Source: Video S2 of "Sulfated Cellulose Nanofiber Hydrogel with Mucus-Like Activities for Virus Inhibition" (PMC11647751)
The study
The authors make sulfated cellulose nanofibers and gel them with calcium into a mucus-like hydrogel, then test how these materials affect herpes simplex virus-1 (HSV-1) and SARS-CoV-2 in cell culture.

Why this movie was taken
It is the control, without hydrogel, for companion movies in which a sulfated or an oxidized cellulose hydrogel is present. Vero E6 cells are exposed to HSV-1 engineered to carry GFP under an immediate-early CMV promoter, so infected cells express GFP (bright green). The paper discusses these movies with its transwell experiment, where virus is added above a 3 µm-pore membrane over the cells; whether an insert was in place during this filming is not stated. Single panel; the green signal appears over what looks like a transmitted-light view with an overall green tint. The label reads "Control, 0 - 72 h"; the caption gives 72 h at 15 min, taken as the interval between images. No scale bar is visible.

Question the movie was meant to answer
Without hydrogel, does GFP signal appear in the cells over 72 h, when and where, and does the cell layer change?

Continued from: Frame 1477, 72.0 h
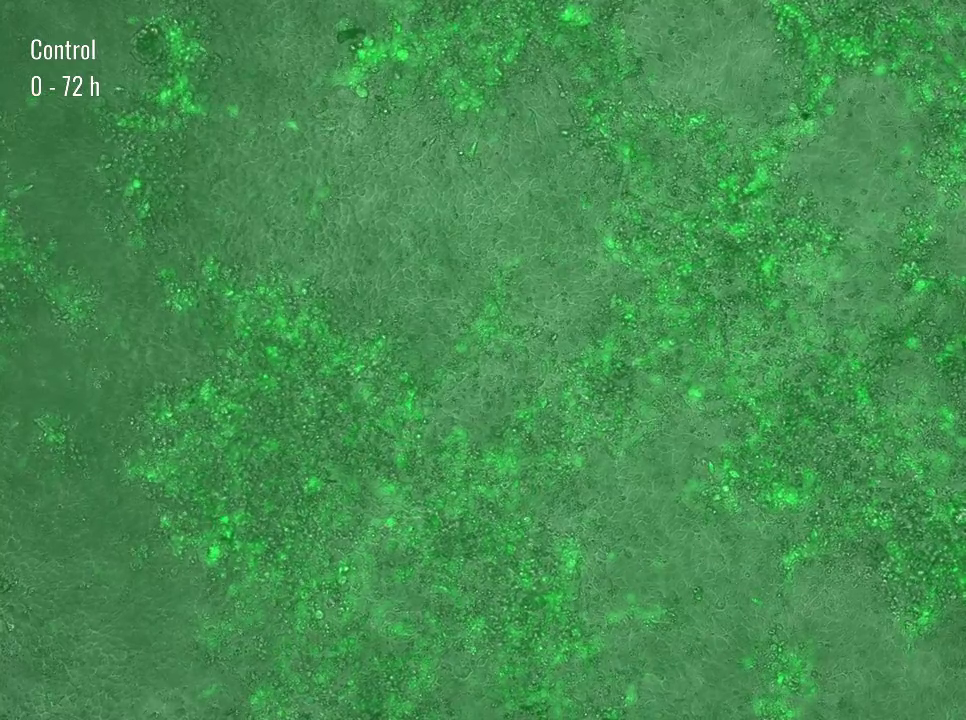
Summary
HSV-1 turns Vero E6 cells into virus producers, and GFP reports when a cell begins expressing the viral genome. The first probable infected cell lit up at about 6 h, then broke up by about 8 h. By 15.5 h about fifteen scattered sites held GFP, most probably infected independently by incoming virions. From about 16 h many became plaques: flat neighbours gained dim GFP, then brightened and rounded as infection probably dismantled their cytoskeleton and adhesions. Progeny could have crossed cell contacts or been released nearby; the movie cannot separate these routes. Plaques began merging by 31 to 34 h, while distant foci from about 37 to 39 h suggest that released virus also seeded the sheet. From about 41 h older cores became GFP-poor and granular, probably as dying cells leaked reporter. GFP-positive area peaked near 57 h at roughly two-fifths of the field and fell to about a third by 72 h, as loss overtook new infection. The result was a merged, dying network with debris still attached, surrounding continuous GFP-negative cells.

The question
The movie answers when and where clearly, and the fate of the layer partly. Without hydrogel, GFP starts in one cell at about 6 h, the time the authors give for first infected cells, and is scattered by 10 h, when the movie's own caption announces them. Separate plaques at 31.5 h become large, linked areas by 45.2 h and an extensive network at 72 h. Cells round up and disintegrate within infected areas, while the sheet between them stays continuous. GFP loss is not a direct measure of death, and the refocus at 45.5 h, shared by the companion wells, limits judgement of damage across it. Insert status and exposure time are unknown, and one control cannot show a hydrogel effect.

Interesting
1. Some early GFP-positive cells vanish without founding plaques: the first by about 8 h, one within 15 min at 22 h, another by about 23.5 h. Infection may abort, or the cells may die or detach before releasing much virus. The loss is clear, the cause uncertain. Single-cell tracking with a late-gene reporter and a death dye would separate these outcomes.

2. Several cells express GFP while flat and round up within hours, yet their GFP-poor remains stay attached. Membrane failure may precede detachment; I am confident of the order of expression and rounding, but less so of leakage. A membrane-impermeant DNA dye, with a nuclear marker to reveal syncytia, would test this.

3. GFP-negative areas persist beside plaques at 72 h as the fronts slow; only a little over half of the field has ever turned GFP-positive. Falling virus output, local resistance or a silent reporter could explain this; I am confident of the persistence, not the cause. Staining for viral antigen, titrating the medium and rechallenging these cells with fresh virus would distinguish them.

